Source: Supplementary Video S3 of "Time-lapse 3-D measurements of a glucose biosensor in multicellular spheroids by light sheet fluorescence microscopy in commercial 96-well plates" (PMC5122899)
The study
The authors adapt a light sheet method that uses one objective for illumination and detection (stage-scanning oblique plane microscopy) to film live multicellular spheroids in 96-well plates, and use it to follow a glucose FRET biosensor in 3-D over time.

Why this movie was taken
It shows one spheroid (plate 1, well C5) of HEK293T cells stably expressing the ECFP-Citrine biosensor FLII12Pglu-700µδ6. It was kept in glucose-free medium, then 25 mM glucose was added by hand at t = 0. False colour is the FRET ratio (acceptor over donor signal; blue 0 to yellow 10), which rises with intracellular glucose but can also be affected by pH and temperature. Brightness is sensitised acceptor emission. The 15 panels are z-planes of the same spheroid, 9 µm apart, from z = 12 to 138 µm, left to right and top to bottom. Volumes were taken about every 10 min, from -73 to 174 min (printed clock). Scale bar 100 µm.

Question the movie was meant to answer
Does the FRET ratio change after glucose is added, when, and does it depend on position in the spheroid?

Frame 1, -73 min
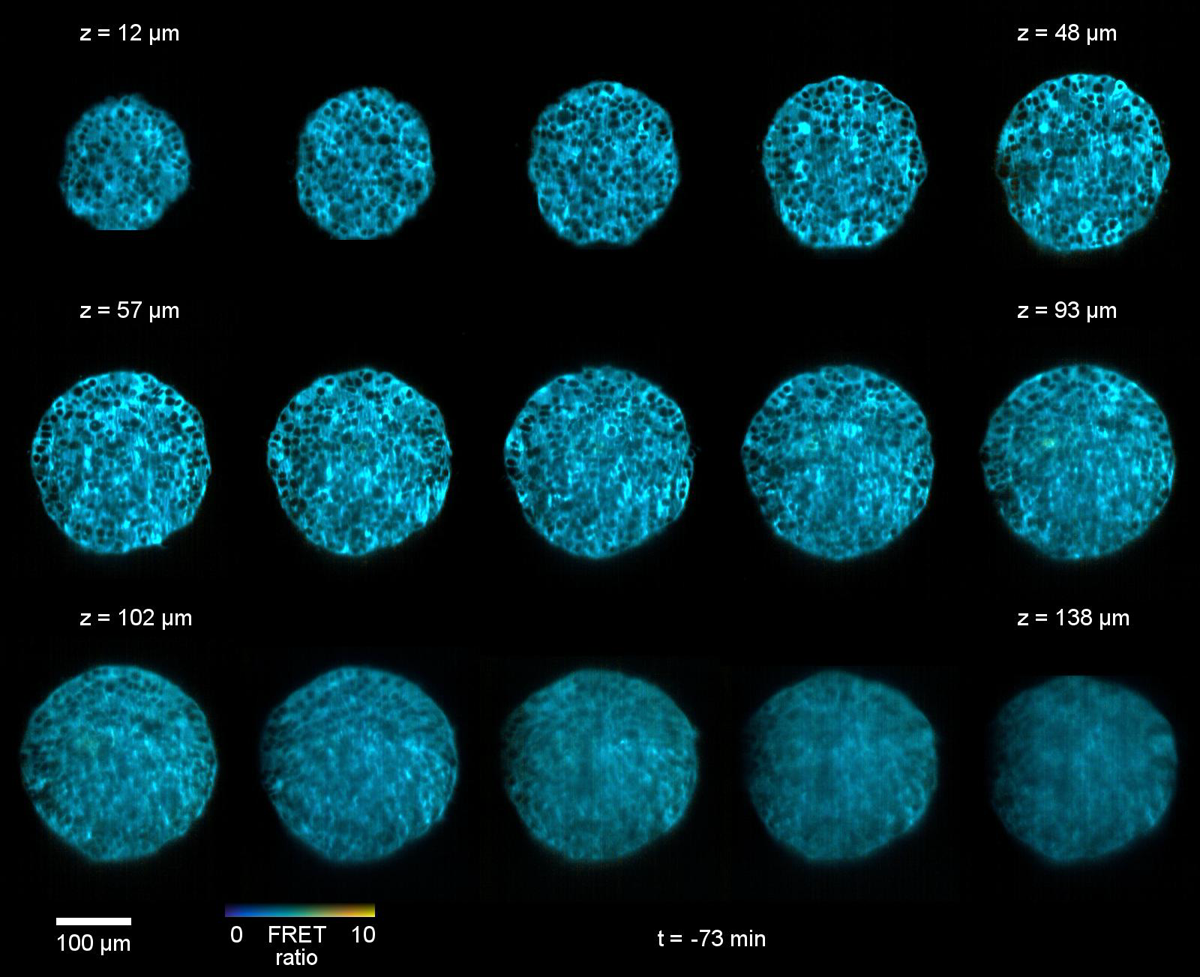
This spheroid is a ball of HEK293T cells roughly 250 µm across at the widest planes shown, each cell carrying a glucose sensor in its cytosol. The sensor links ECFP and Citrine through a bacterial glucose-binding protein, which changes shape when it binds glucose and so raises FRET; in other work it is half-occupied near 1 mM glucose (PMC5997345). Cytosolic glucose reflects a balance between entry, in HEK cells probably mainly through GLUT1, and phosphorylation by hexokinase. Inner cells depend on glucose diffusing between their neighbours, which consume some of it. Adding 25 mM will test whether cells fill, how fast, and whether the core lags. Diffusion over this radius should take minutes or less, so a brief delay could fall between volumes.

Now, 73 min before addition, the cells are glucose-deprived and the ratio is low, about 3.5 to 4, and similar from rim to core, as expected if little sensor is occupied. The sensor fills the cytoplasm and is largely excluded from nuclei, which appear as dark discs in closely packed, apparently intact cells. Brighter cells at a similar ratio probably express more sensor. A few dim cells just off the centre at z = 66 µm already read about 4.4 among neighbours near 3.6. Without glucose outside, that is more likely local damage, altered pH or weak donor signal than glucose. The same caution applies to a small raised patch deep at z = 93 µm, where scattering blurs cells together.

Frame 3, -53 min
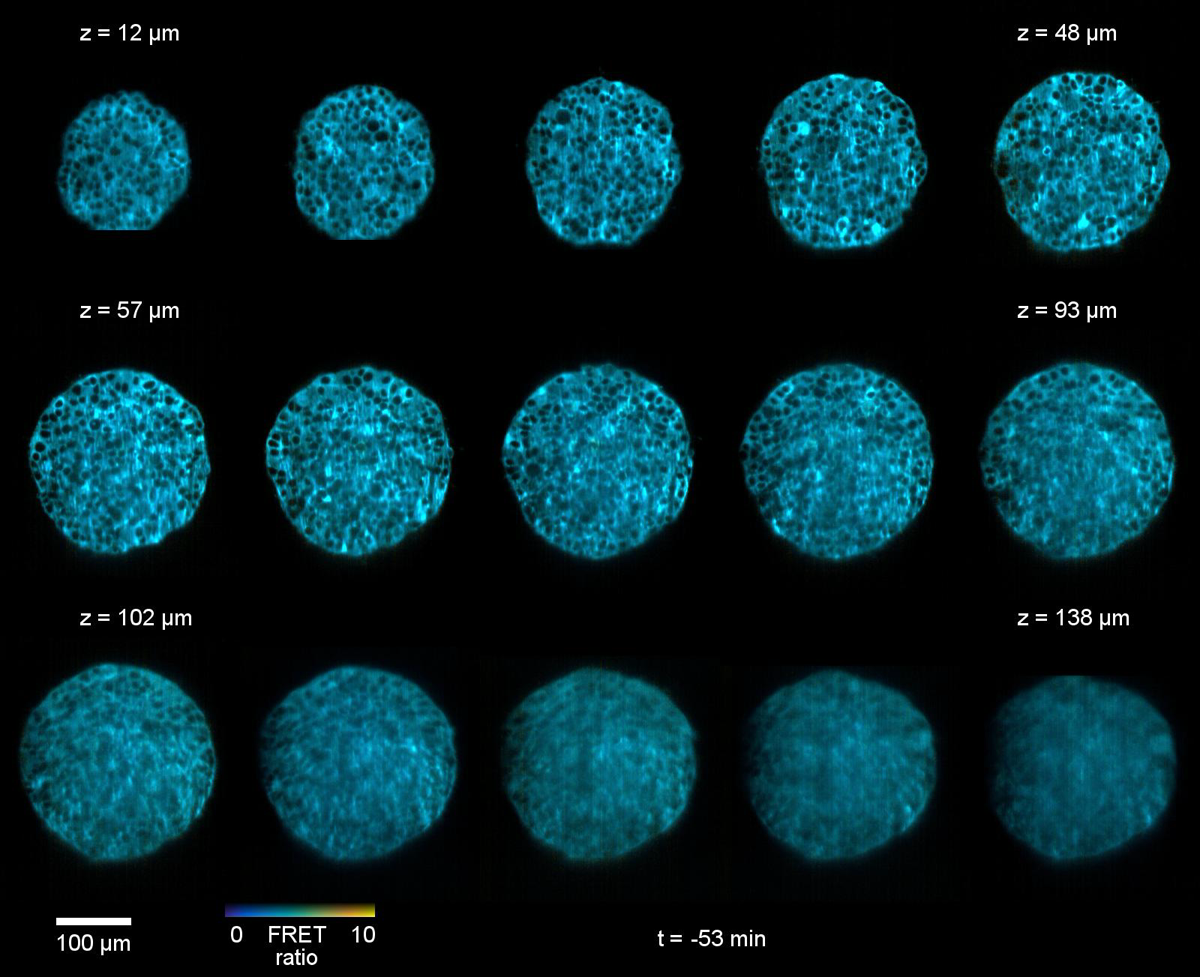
The cells hold a steady low-glucose state: over these 20 minutes the FRET ratio stays low from rim to core, with no trend beyond about 0.1 that would suggest cytosolic glucose is rising or draining further. Most sensor is therefore probably already unoccupied. Any residual glucose, for example from glycogen, would be phosphorylated by hexokinase about as fast as it appears. This makes a usable baseline, but it does not show that temperature or pH is constant. Spheroids kept in 25 mM glucose on the same plate (Video S4) lose about 0.3 ratio units over the same 20 minutes, so cells may still be settling after handling in a way that empty sensors cannot report.

The spheroid keeps its diameter and its tightly packed, nucleus-excluding cells, so deprivation is not visibly breaking it up. Individual cells shift slightly among their neighbours; one strongly expressing cell near the rim at z = 48 µm goes from a ring around a dark nucleus to a compact bright body, probably by rounding up or moving relative to the plane. The small higher-ratio patch near the centre at z = 84 to 93 µm has faded, which could be a few cells changing or moving, or an imaging effect at depth.

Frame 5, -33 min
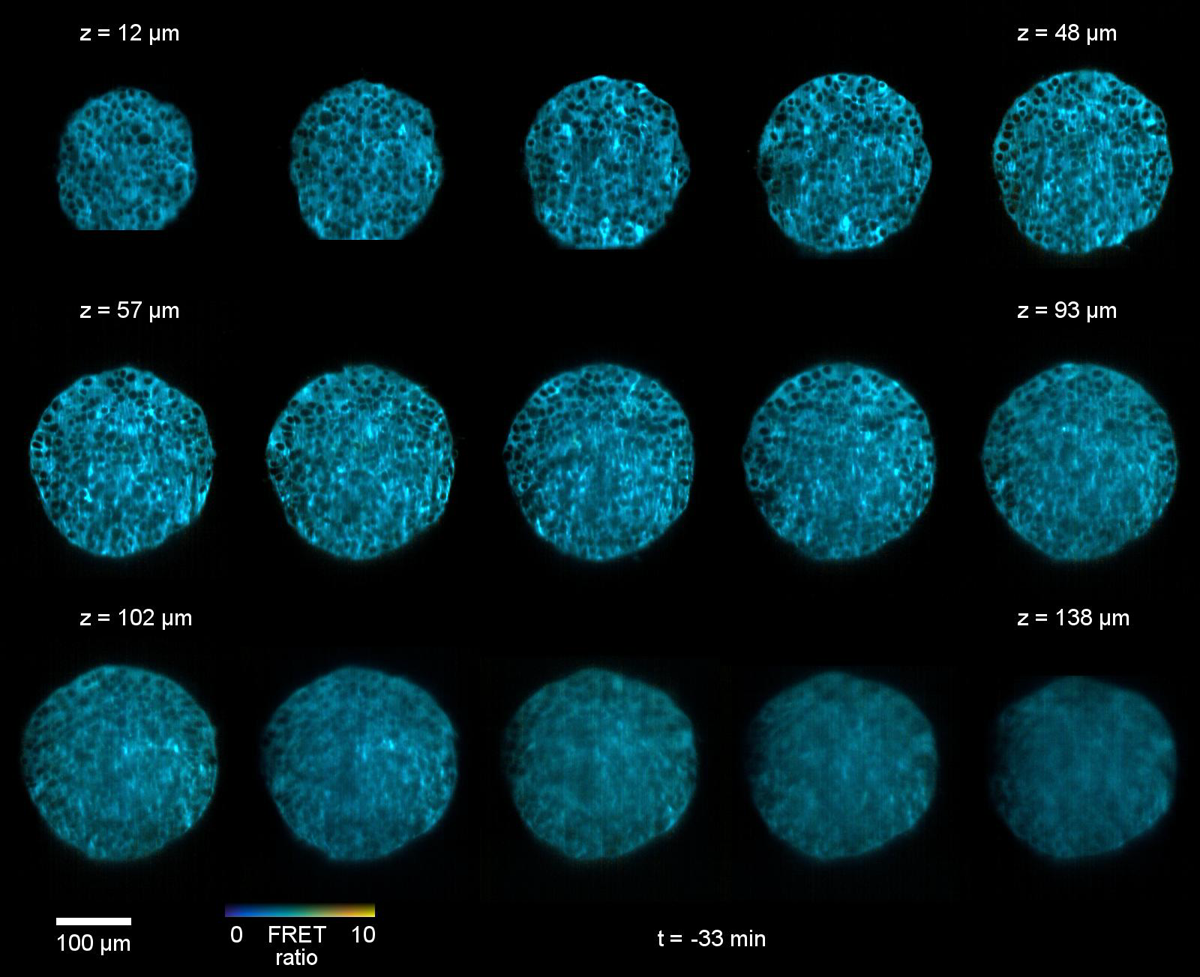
The cells remain in the same glucose-poor steady state. The FRET ratio is still low from rim to core, with no lasting rise or fall over these 20 minutes, so little additional sensor seems to have gained or lost glucose. The baseline now spans 40 minutes, and a later rise sustained beyond this scatter would be easier to attribute to the addition.

The spheroid looks larger only in its shallowest planes, roughly 5 to 10% wider at z = 12 to 30 µm, while its widest planes barely change. Real growth or osmotic swelling should enlarge both, and HEK cells divide far too slowly to add this much in 20 minutes. The whole ball has more likely moved by about one plane spacing relative to the optics: strongly expressing rim cells seen earlier at z = 39 µm now have probable counterparts at z = 30 µm. Such movement also makes the rounding-up suggested earlier for a bright cell less likely. The cells stay packed, with nuclei excluding sensor.

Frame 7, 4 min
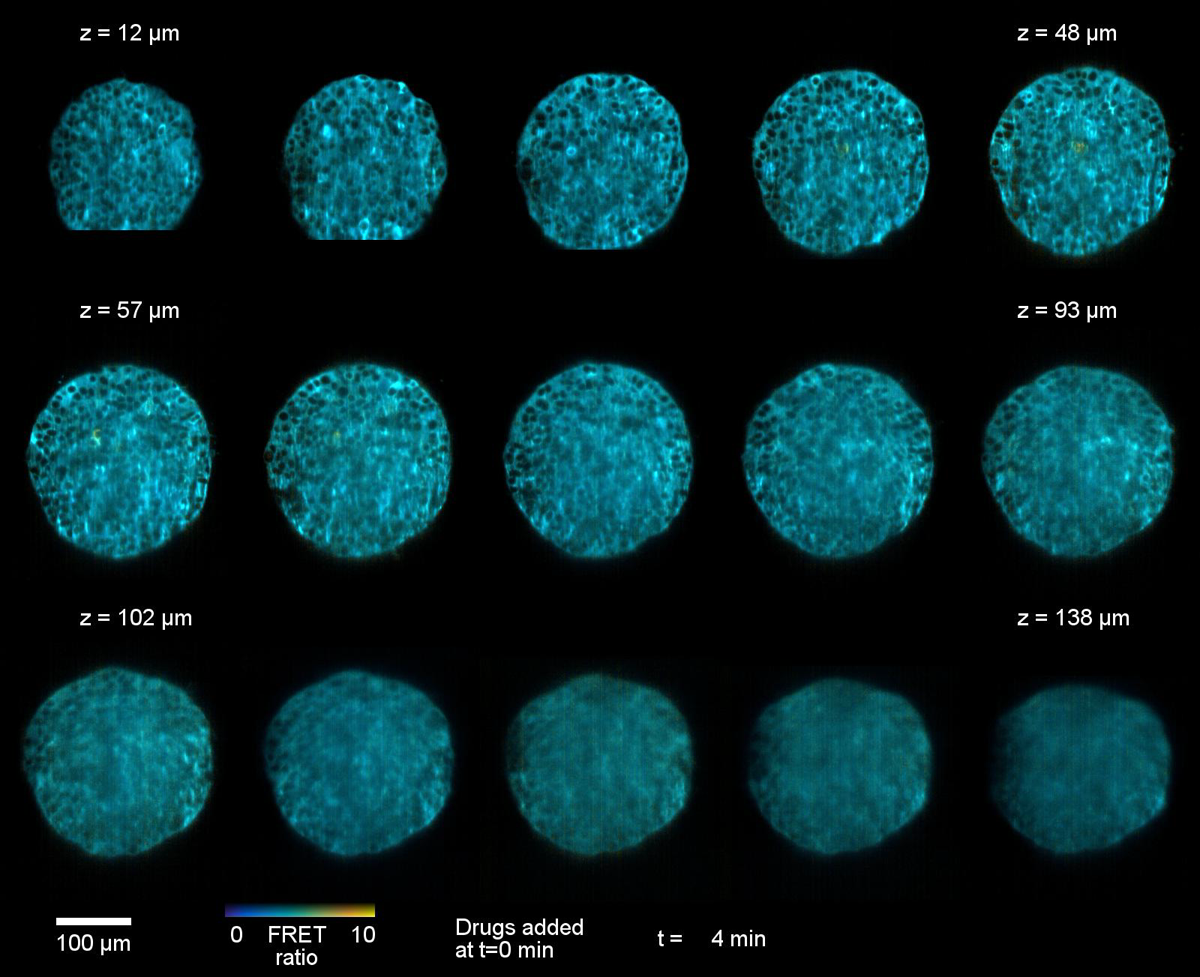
The cells may be starting to take up glucose. Four minutes after addition, the FRET ratio has risen by roughly 0.3 to 0.5 units across the spheroid, well beyond the baseline scatter. Glucose entering through transporters faster than hexokinase removes it would raise sensor occupancy this way. Handling probably contributes, though. On the same plate (Video S4), spheroids kept without glucose rise by about 0.1 over this interval, and spheroids already in 25 mM glucose rise by about 0.4, perhaps because a disturbance such as cooling slows phosphorylation. The part owed to new glucose is therefore uncertain until the rise outgrows the controls. No clear rim-first front is visible here, which fits rapid diffusion between cells but does not prove it.

A few interior spots, about one or two cells wide, show a much higher ratio at z = 39 to 48 µm and, elsewhere, z = 57 to 66 µm, reaching about 5.5 where neighbours read 4.1. The spot near the centre is not newly filled: at -23 min it already read about 4.5 against 3.6. Its excess therefore began without external glucose, which points to unusual or damaged cells, or a local signal error, rather than faster uptake.

Shallow planes are wider and the deepest slightly narrower, so the ball has probably shifted further along z rather than swollen.

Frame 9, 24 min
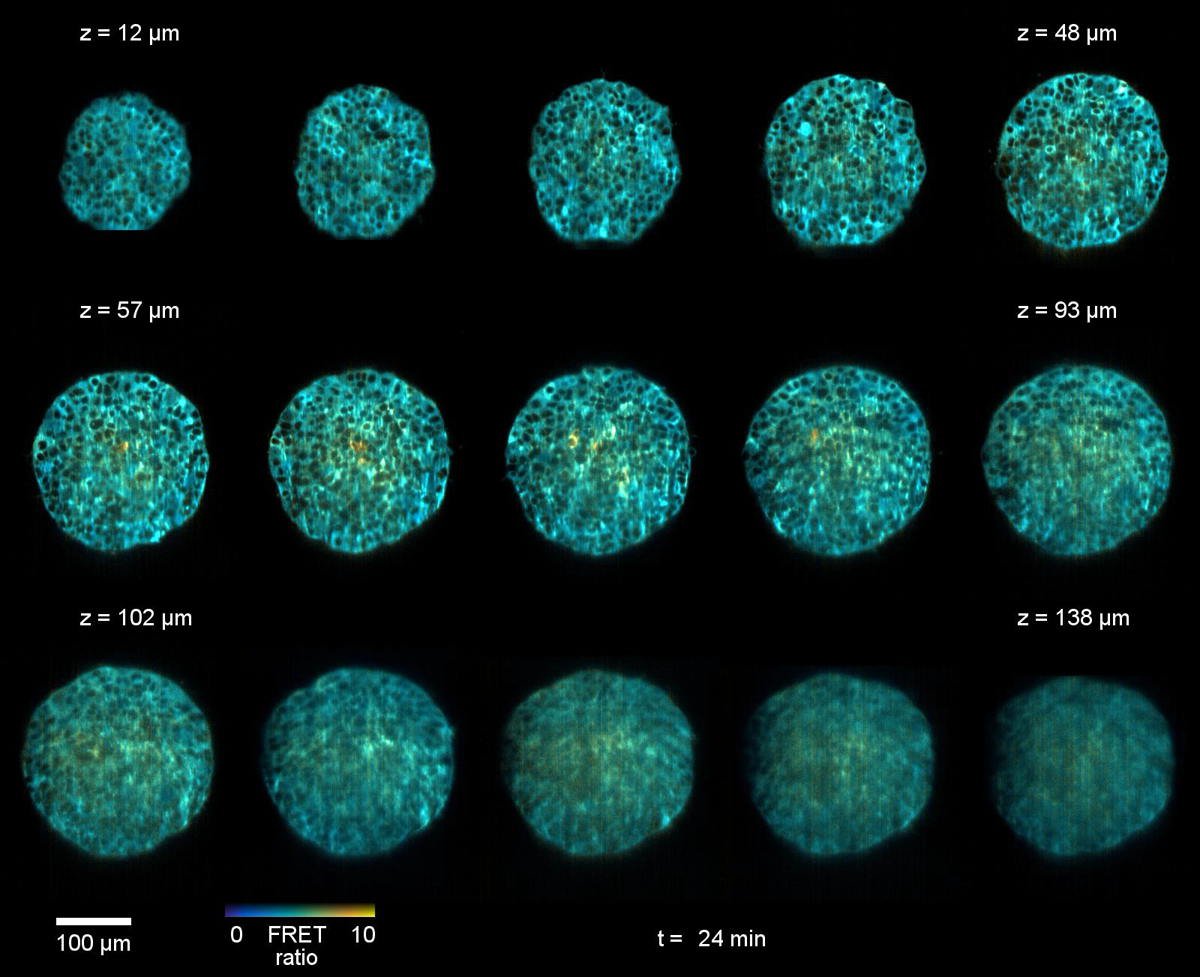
The cells are now accumulating glucose: the small rise at 4 min has persisted and grown. By 14 min the FRET ratio has climbed by about 1 unit or more from rim to core, and by 24 min it has climbed further mainly in the interior, to about 5.4 in the core, while the rim stays near 4.75. Uptake has probably outpaced hexokinase, leaving more sensor occupied. Spheroids kept without glucose on the same plate (Video S4) are back at their low baseline by 24 min, so handling alone does not explain this rise. Acidification from renewed glycolysis is an unlikely cause, since the sensor's glucose affinity was unchanged between pH 6 and 7 in trypanosomes (PMC5997345).

A core reading above the rim at z = 57 to 84 µm is opposite to a supply limit. Inner cells may phosphorylate glucose more slowly. The unfed spheroids show no such gradient, so depth alone does not create it, though signal loss could exaggerate it. The high-ratio spots now appear as clusters of several cells; because the central one stood out before glucose was added, its cells may be stressed or damaged rather than simply well filled.

Shallow planes narrow while the widest hold, and the hot spots lie about two planes deeper, so the ball has probably shifted back along z rather than shrunk osmotically.

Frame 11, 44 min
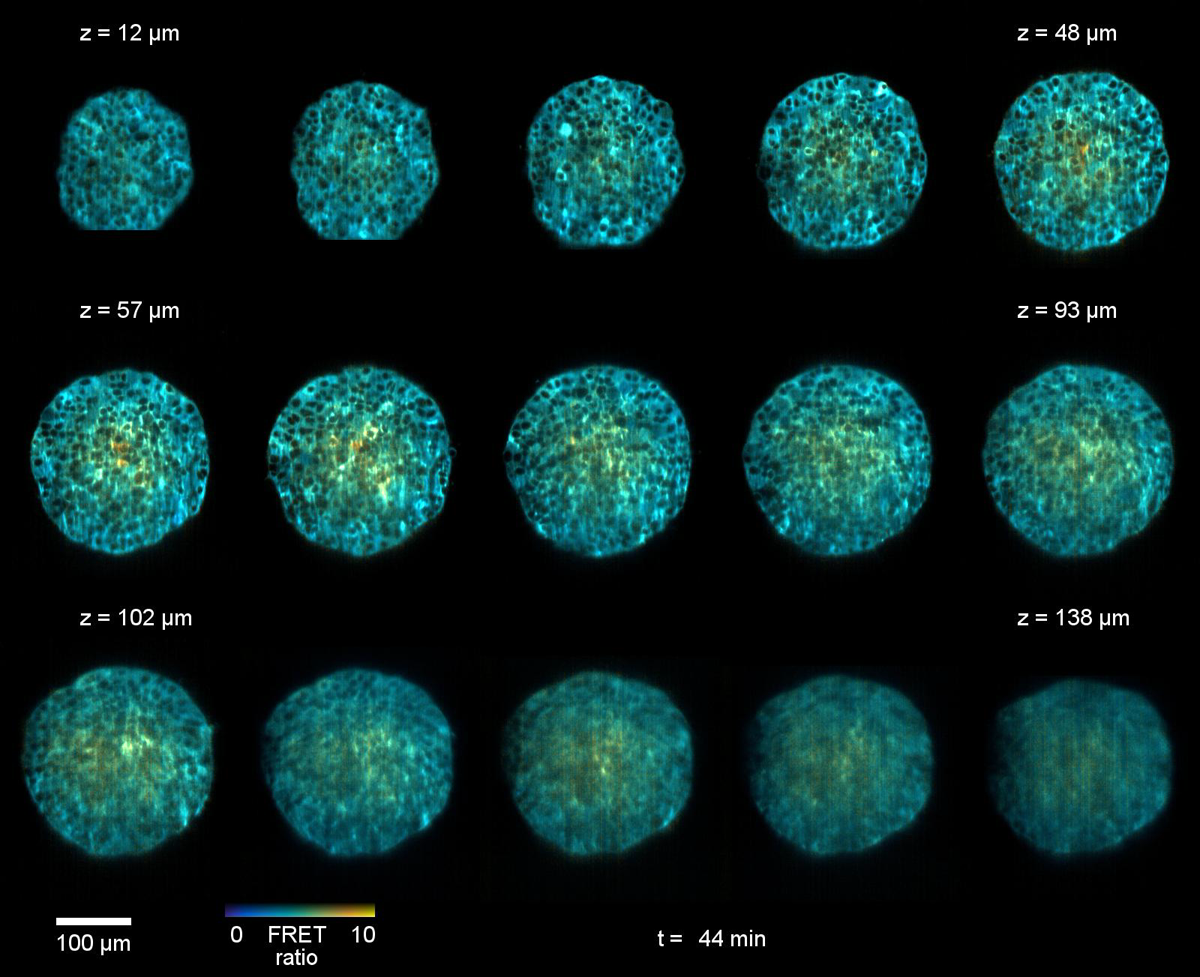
The inner cells gain glucose until about 34 min and then level off, while the outermost layers are already losing some, so the response now depends on position. The core ratio climbs from about 5.4 to 5.8 by 34 min and eases slightly by 44 min; the rim falls from about 4.75 to 4.45, roughly a third of what it had gained. Because core sensors read higher, the rim is not limited by sensor saturation. Part of the fall seems plate-wide: spheroids kept throughout in 25 mM glucose (Video S4) drop by about 0.25 at both rim and centre over the same 20 minutes, probably as cells recover from handling and phosphorylate glucose faster again. Against that background the core's gain is the stronger sign of continued filling. Inner cells may use glucose more slowly or carry more transporters, but the ratio cannot separate these.

The gradient now also shows clearly at z = 39 to 48 µm, where cells are still well resolved and the baseline was nearly even. A fixed depth artefact alone is therefore less likely, though it could exaggerate the contrast.

The high-ratio cluster persists but lies shallower, as does a strongly expressing cell that moves from z = 39 to 30 µm, so the ball has shifted by about one plane.

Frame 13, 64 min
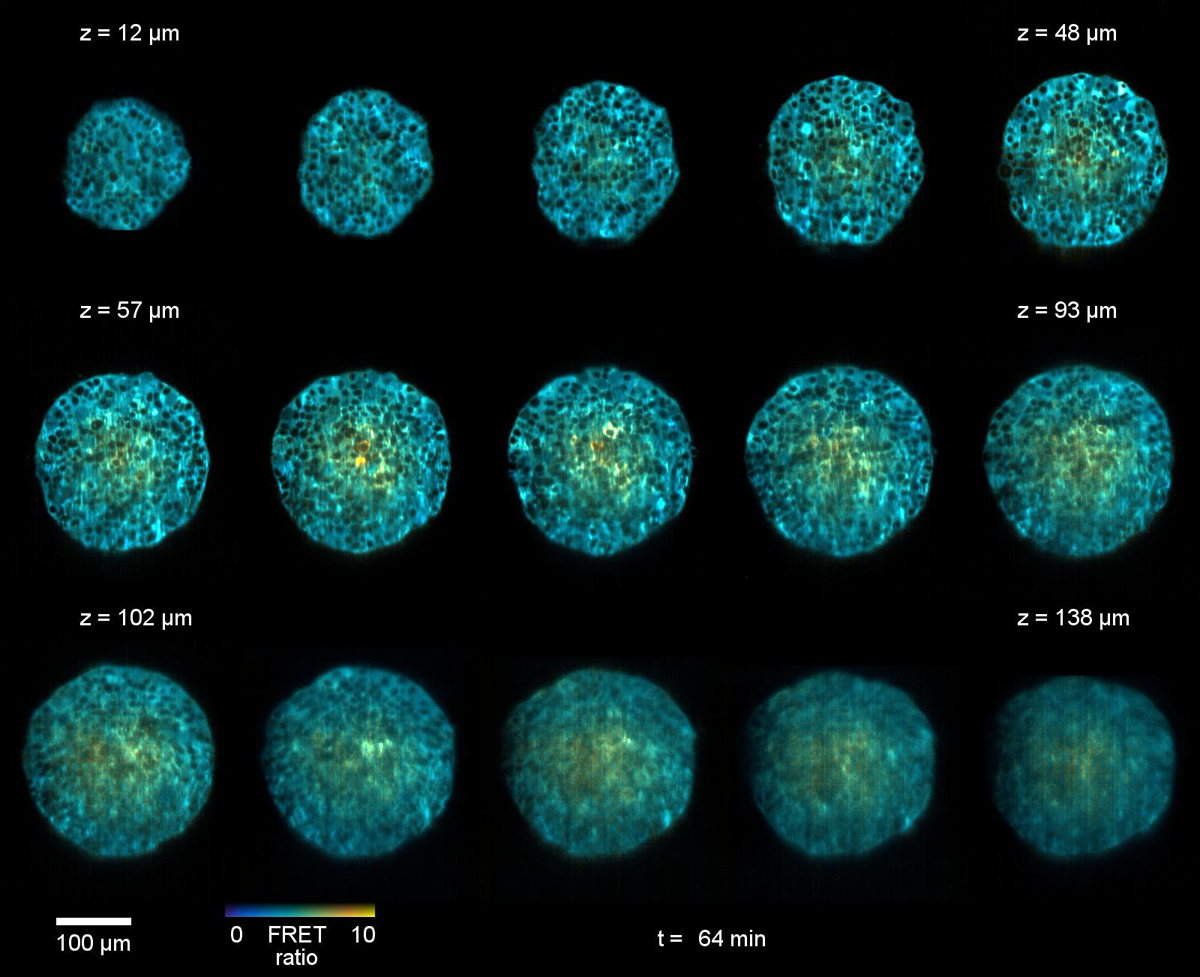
The inner cells are close to a steady state, but the outer cells are not: their free glucose is still falling. Between 44 and 64 min the core's FRET ratio stays near 5.6 without a clear further climb, while the outermost cells drop from about 4.45 to 4.3, beyond the baseline scatter. Spheroids that never lacked glucose (Video S4) do not fall at the rim over this interval, and the other newly fed spheroids do, so this decline probably belongs to the recovery from deprivation. Glycolysis speeding up again would lower free glucose this way; reduced transport could too. In the core, transport in and hexokinase removal are probably near balance at a higher level.

The ball has shifted deeper by about one plane: a strongly expressing cell moves from z = 30 to 39–48 µm. The core's weaker ratio at z = 48–57 µm thus probably reflects tissue nearer the cap, not glucose loss. The gradient seems to travel with the tissue, arguing against an artefact tied to the plane, though scattering along the path through tissue remains possible.

The high-ratio cluster travels too, now at z = 66–75 µm, and has not spread clearly. A neighbouring cell still shows sensor around a dark nucleus, so it at least has not ruptured.

